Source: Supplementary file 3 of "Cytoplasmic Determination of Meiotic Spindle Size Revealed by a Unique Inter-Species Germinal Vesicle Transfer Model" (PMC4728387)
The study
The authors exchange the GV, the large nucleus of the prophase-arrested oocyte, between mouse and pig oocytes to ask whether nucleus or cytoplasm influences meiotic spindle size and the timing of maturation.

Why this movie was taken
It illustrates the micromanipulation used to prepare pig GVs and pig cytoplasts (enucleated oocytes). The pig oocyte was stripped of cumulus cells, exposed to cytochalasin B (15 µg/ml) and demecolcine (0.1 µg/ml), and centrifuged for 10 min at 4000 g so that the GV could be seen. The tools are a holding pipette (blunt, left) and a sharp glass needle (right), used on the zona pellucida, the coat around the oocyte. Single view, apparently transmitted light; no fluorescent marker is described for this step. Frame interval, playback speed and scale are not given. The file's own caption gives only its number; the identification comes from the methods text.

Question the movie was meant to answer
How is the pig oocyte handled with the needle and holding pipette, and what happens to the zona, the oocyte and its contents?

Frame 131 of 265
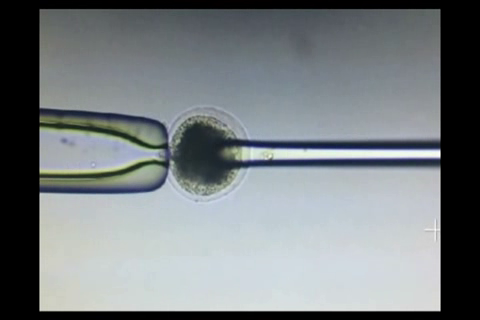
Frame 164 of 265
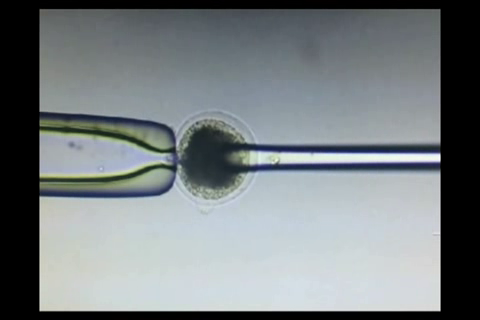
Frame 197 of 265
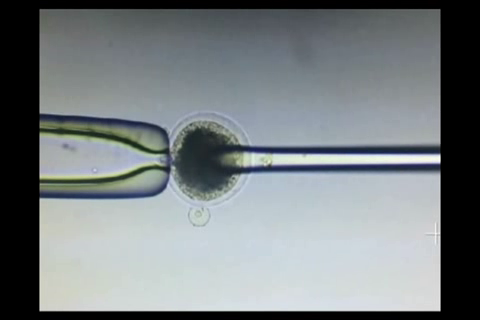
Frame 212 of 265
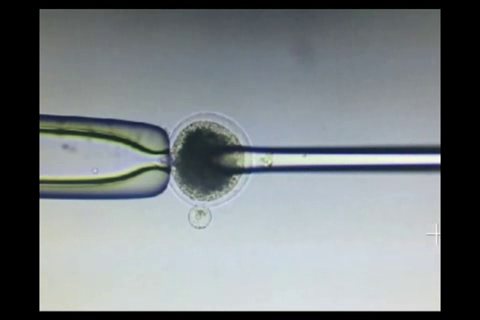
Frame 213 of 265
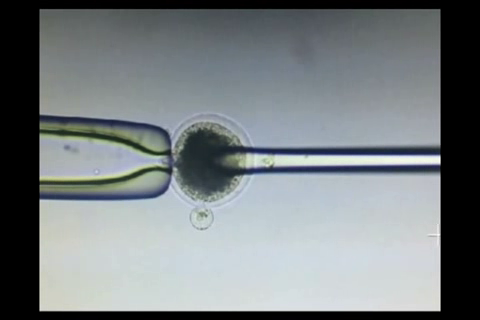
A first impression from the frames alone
The GV-like body leaves before most granular cytoplasm, while the lipid mass stays inside. The frames show a clear bud that becomes a smooth sphere with one round inner body. Dark granules gather at its zona-facing side only around the end of its emergence and afterwards. The opaque central mass remains in the oocyte throughout. A generally raised pressure does not by itself select the nucleus, so something must order the exit. Possible reasons are that the GV lay against the slit after centrifugation or orientation by the operator, that the slit matches the GV in size, or that packed lipid flows less easily than the clear layer. Identification as the GV rests on shape and the nucleolus-like body alone.

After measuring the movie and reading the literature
Squeezed pig egg expels its nucleus first
In the one pig egg filmed, pressing pushed a clear nucleus-like sphere out through a cut in the coat, and grains of cell material followed while the dark core stayed inside, probably because the operators cut beside the nucleus on purpose.

What is missing first: this is one egg (1 of 1 pig GV extrusions; 0 in the three other movies). There is no DNA stain and no slit placed elsewhere, so cause cannot be tested here.

Within that limit the first reader saw correctly. The needle tip runs along the lower zona, and the bud later emerges on that path. The egg is then pressed from the right. A clear nub appears by about frame 138-144 and its front advances until 185-190, when it is a smooth sphere about 21-22 px wide with one round inner body. Dark granules are absent above 45 grey levels through frame 194, first reach 4 pixels at 196, and rise to 54 by 226, on the zona-facing side; the same detector marks most of the granular rim behind the slit. Before about 184 the bud is less sharp, so granules could be missed there; the secure clear window is 186-194. A looser threshold marks 7-23 pixels at 184-194, probably the inner body. So the granules follow the sphere's emergence rather than its end. The dark core stays inside, though its measured area falls 3-14% and a small loss is not excluded.

The sphere is very probably the GV, by inference: about 32 um if the egg is 120 um, with a nucleolus-like inclusion, and the supplement calls it the pig GV. Other pig GVs obtained in this study contain DNA (Fig. 4A), but this sphere was not stained.

Why first? The first reader listed orientation by the operator among several causes. The paper states it: eggs were centrifuged to see the GV, the slit was made near it, and it was squeezed out by pressing. Figure 1B draws this, and Figure 2B shows a pig GV close to the surface. A review describes the same and related methods, including cutting directly over the GV. Placement is therefore the likeliest cause, about 80%.

One thing sits less easily with plain nearness: granular rim lies in projection right behind the slit, yet the sphere came out granule-free. Either the GV touched the membrane at another depth, or it plugged the opening. Neither can be decided here. Stiff lipid may help retain the core but is not needed, as the core lies behind the rim.

Verdict: observation real in one egg; procedure and expected result already in the source paper. What remains is a small technical detail, the later arrival of granules.

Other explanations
(1) Packed lipid flows less easily, so the core stays. For: core shadow points to the slit but does not leave. Against: the core is separated from the slit by the granular rim, so distance suffices. Main cause ~7%; contributor ~30%. (2) Slit size or a plugging GV orders the exit. For: narrow attachment, and granules enter only after the sphere is nearly full size. Against: slit width unresolved; a plain sieve would let granules pass first. ~5%. (3) The sphere is a bleb of clear cytoplasm. For: no DNA stain, a single outline seen. Against: one round nucleolus-like inclusion, inferred GV-like size, caption 'Pig GV was squeezed out'; the paper's transferred pig GVs contain DNA (Fig. 4A), though that is not this sphere. ~5%. (4) Focus hides earlier granules. For: bud less sharp before ~184. Against: in-focus frames 186-194 are still granule-free above 45 grey levels while rim granules are detected. ~3%.

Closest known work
PMC4728387 (source, opened): same event and same stated procedure; what is left is only the frame order of sphere then granules in one egg. PMC5767640 (GV-transfer review, opened): nearest other paper; repeats this pig method, describes ejecting GV karyoplasts through a zona slot by raised holding-pipette pressure, lancing the zona 'immediately overlying the GV' in human eggs, and karyoplasts of about 30-40 um. Same: nucleus expelled through a slit beside it. Differs: no time order of nucleus and granules. Dang-Nguyen 2017 (cited there) was not found and not opened. PMC12669909 (lipid-droplet methods) only seen as a hit, not opened.

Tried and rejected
Circle fit of the sphere (unstable; replaced by front and width). Phase-correlation registration (missed sideways motion; replaced by template matching). Dark-core area under the needle (shadowed; replaced by needle-free frames). Search for the GV inside the egg before exit: only a faint paler patch, not identifiable. Search for a second pig extrusion: none. Earlier statement that the core area is nearly unchanged was narrowed: it falls 3-14% depending on threshold.

